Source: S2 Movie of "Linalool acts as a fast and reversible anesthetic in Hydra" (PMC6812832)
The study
The authors test whether linalool, an alcohol found in flowers, can be used as an anesthetic for the freshwater polyp Hydra, and what it does to movement, feeding, surgery, imaging and regeneration.

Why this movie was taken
It is part of the tests of body movement after touch. Nerve-free polyps were made by heat-shocking Hydra vulgaris strain A10 (a chimera with temperature-sensitive interstitial cells) and force-feeding them for three to four weeks. A polyp is pinched with fine forceps, either in Hydra medium or after 10 min in 1 mM linalool. No fluorescent marker is described; the image is greyscale. The caption describes two panels (medium left, linalool right), but the first and last frames supplied show one panel labelled "1mM Linalool"; whether the medium control appears in this file is unsure. The printed clock runs from 0 s to 5 s in these frames; playback is 1 frame per second. Scale bar 1 mm.

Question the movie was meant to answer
How does the body of a polyp without nerve cells respond to a pinch in linalool, compared with Hydra medium?

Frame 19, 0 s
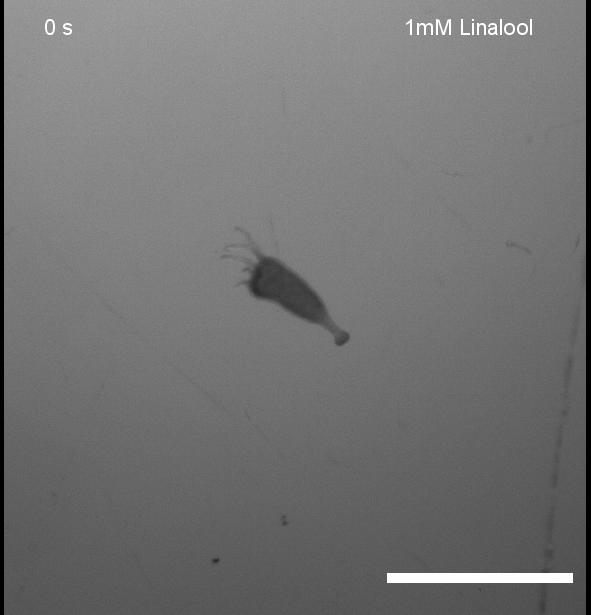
A Hydra polyp is a two-layered epithelial tube around a gut cavity, with a mouth ringed by tentacles at one end and a basal disc at the other. Its muscle is built into the epithelium: ectodermal cells carry lengthwise contractile fibres that shorten the body, and endodermal cells carry circular ones that narrow and lengthen it. Heat shock should have eliminated the interstitial stem cells that replace neurons and stinging cells. From other work, nerve-free polyps lose most spontaneous movement and ignore mild touch, yet contract body and tentacles when pinched, with excitation passing between epithelial cells through gap junctions [PMC10770230].

The medium control earlier in this movie shows that reflex. At its 3 s the forceps squeeze the mid-body shut; by 4 s the polyp has shrunk from about 1.15 mm to roughly half that length, thickened from about 0.33 to 0.45 mm, and pulled its tentacles into stubs. It stays balled to 7 s. So epithelium alone, by design, can contract the whole body within about a second.

The linalool polyp now starts as a smaller animal, about 0.6 mm long, with a broad, dense trunk, a slender, paler peduncle and a flared basal disc. Its short, thin tentacles are extended. It is not balled up, but one frame cannot separate relaxed muscle from steady partial tone, nor confirm that neurons are absent.

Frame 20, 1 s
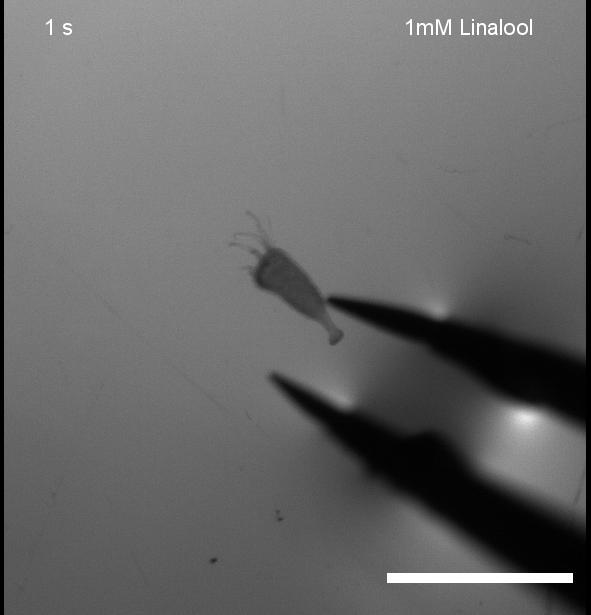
The polyp keeps its length as the forceps arrive, so the epithelium has not yet produced a visible contraction. The jaws are still open: one tip lies against, or just over, the lower trunk near the peduncle, while the other is well clear, so this is at most a light touch and not the pinch. Head-to-foot length stays near 0.6 mm, the peduncle remains slender and the tentacles stay extended. If the lengthwise ectodermal fibres had fired, the body should have shortened and thickened.

The whole animal swings by roughly ten degrees, with head and basal disc moving in opposite directions. That fits a passive turn from contact or displaced water better than local bending by muscle, and suggests the disc is not firmly stuck down. The paler trunk probably reflects changed lighting with the forceps in view. Lack of response here says little about linalool, because a touch this weak may not excite a nerve-free epithelium anyway.

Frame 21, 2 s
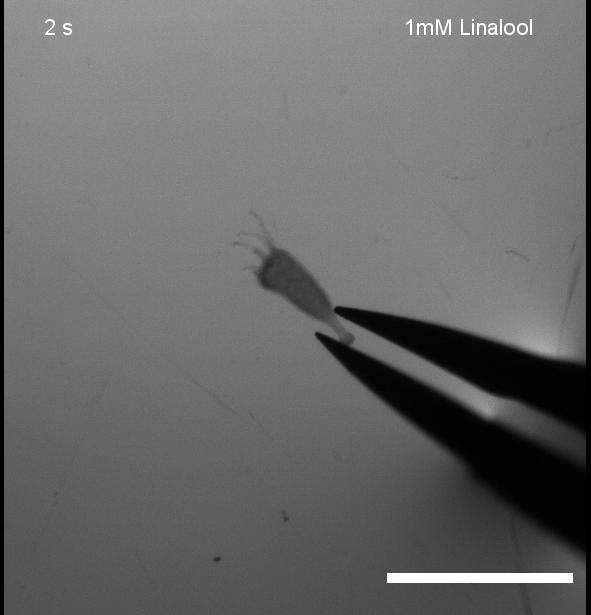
The epithelium still has not contracted, and the squeeze has not yet happened. The forceps jaws have closed to a gap of roughly 0.17 mm and now flank the trunk–peduncle junction. One tip lies at its edge and the basal disc meets or overlaps the other jaw, but the peduncle is not visibly flattened. The polyp stays about 0.6 mm long with its tentacles extended, so neither the lengthwise fibres of the trunk nor those of the tentacles have visibly shortened their tissue.

The foot end shifts by under 0.1 mm and the body turns a few degrees. Nearby debris drifts in a similar direction to the head, so flow or a gentle push probably explains this better than muscle, again consistent with a loosely attached disc.

Repeated light contact without a response could mean linalool has made the epithelial cells less excitable, or simply that the stimulus is below threshold for a nerve-free polyp.

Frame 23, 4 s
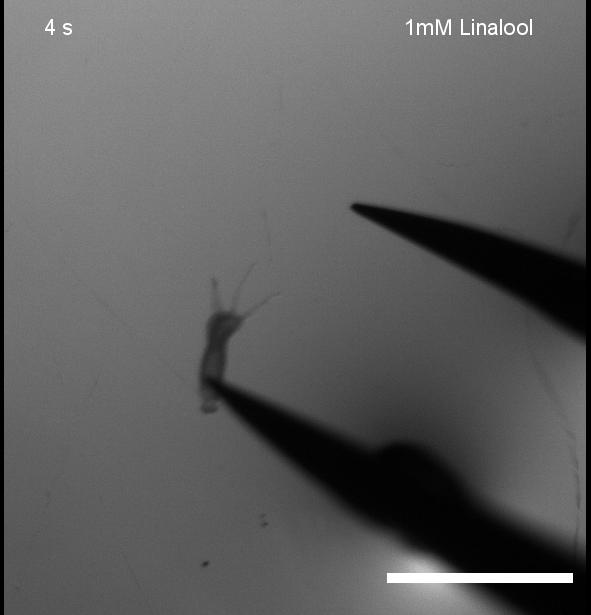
The nerve-free epithelium is now disturbed by the forceps but gives no strong contraction. At 3 s the jaws, about 0.15 mm apart, lie around the trunk base; one overlaps the peduncle, and the basal disc juts out beside the trunk with almost no peduncle showing. The head tilts, and head to foot is about 0.5 mm. The jaw may be folding or pressing the peduncle, or the tissue there may be shortening locally. Full closure is not seen, so the hardest squeeze falls between frames.

By 4 s the jaws are wide open, and the polyp has been carried about half a millimetre and turned by roughly 55 degrees, most simply by the tip still overlapping its lower body. It is about 0.55 mm long, but its waist below the head is only about 0.13 mm wide. If the lengthwise ectodermal fibres had shortened a sealed, fluid-filled tube, it should have thickened. Narrowing fits better with squeezed tissue, gut fluid displaced or lost through the mouth, or a rolled view; local circular contraction remains possible. The tentacles stay long and thin.

The medium control had already halved in length with its tentacles retracted at this point. That contrast fits linalool damping epithelial excitability or contractility, although the control was visibly squeezed shut at mid-body and this animal was handled near the foot.

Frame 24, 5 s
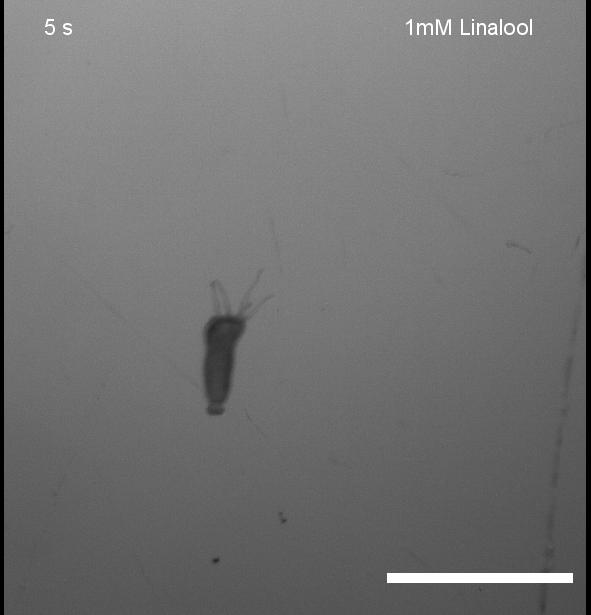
The nerve-free epithelium still does not mount a whole-body contraction after the forceps withdraw: the polyp stays an elongated tube about 0.55 mm long, with its tentacles thin and extended. The waist below the head refills from roughly 0.13 to 0.18 mm wide, without clear further shortening. Elastic recoil of the mesoglea, the matrix between the two epithelial layers, and redistribution of gut fluid probably explain this. Such quick recovery makes lasting fluid loss, suggested at 4 s, less likely.

The polyp has not returned fully to baseline. It is still roughly a tenth shorter, and the trunk now reaches almost to the basal disc where a slender peduncle was. Weak lengthwise contraction of the lower body is therefore possible, although residual deformation or tilt could look similar.

At the same clock time the medium control was a ball with stubby tentacles. Linalool may thus dampen epithelial excitability, gap-junction spread or contractility without neurons being needed. Pinch force and site were not matched between the two animals, and only about a second has passed since the jaws opened, so a weak or delayed response cannot be excluded.

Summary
A Hydra polyp is an epithelial tube in which ectodermal fibres shorten the body and endodermal fibres narrow it. By design, these animals lack neurons, so any active response should come from epithelial cells that sense force and pass on excitation. The movie first shows the medium control: forceps squeeze the mid-body shut at 3 s, and by 4 s the polyp has shrunk from about 1.15 mm to roughly half that, thickened, and pulled its tentacles into stubs. It stays balled to 7 s. The linalool polyp starts extended, about 0.6 mm long, with a slender peduncle and thin tentacles. Forceps approach at 1 s and flank the trunk–peduncle junction at 2 s, without shortening. At 3 s they lie around the trunk base, one jaw overlapping the peduncle. By 4 s the polyp has been carried and turned, with a waist below the head. From 5 to 7 s the trunk refills, while the body stays roughly a tenth shorter and the slender peduncle does not return. Most of this looks like passive deformation and recoil. The tentacles stay extended, and the polyp never balls up.

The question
The movie answers this for one animal in each condition. In medium, the nerve-free polyp contracts its whole body within about a second of the squeeze; in linalool it stays elongated, with extended tentacles, for three seconds after the jaws reopen. This fits linalool acting on the epithelium itself. The slight shortening and lost peduncle leave room for a weak local contraction. The pinches are not matched: the control was visibly closed upon at mid-body, whereas the linalool polyp, half as long, was gripped near the foot and its jaws are never seen fully shut. The loss of neurons is not shown, and one pair cannot separate impaired sensing, cell-to-cell spread or contractility. In another movie of the study (S8), an epithelial calcium reporter lights up the whole body column after a pinch in medium but only bands at the pinch sites in linalool. That favours blocked spread over a complete loss of sensing, although the described strain is not stated to be nerve-free.

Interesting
1. The peduncle disappears from view under the jaws at 3 s and has not reappeared by 7 s, leaving a wider lower body. A contraction confined to the pinched tissue could explain this, in line with the local calcium activity in S8; residual deformation or displaced gut fluid could too. Confidence is low to moderate. Epithelial calcium imaging in a nerve-free polyp would test it.

2. The waist refills from about 0.13 mm at 4 s to 0.18 mm at 5 s, and the trunk is close to its starting width by 7 s. Mesoglea elasticity and fluid pressure may restore shape without muscle activity, and large lasting fluid loss is unlikely; relaxation of a local circular contraction is possible. Confidence is moderate. Calibrated squeezing with contraction blocked would separate them.

3. The basal disc moves with the body at 1–2 s, suggesting weak attachment. From other work, nerve-free polyps can no longer attach their foot [PMC10770230], so nerve loss is the simplest cause and linalool need not be involved. Confidence is moderate. Measuring detachment under controlled flow, with and without linalool, in normal and nerve-free polyps would test this.

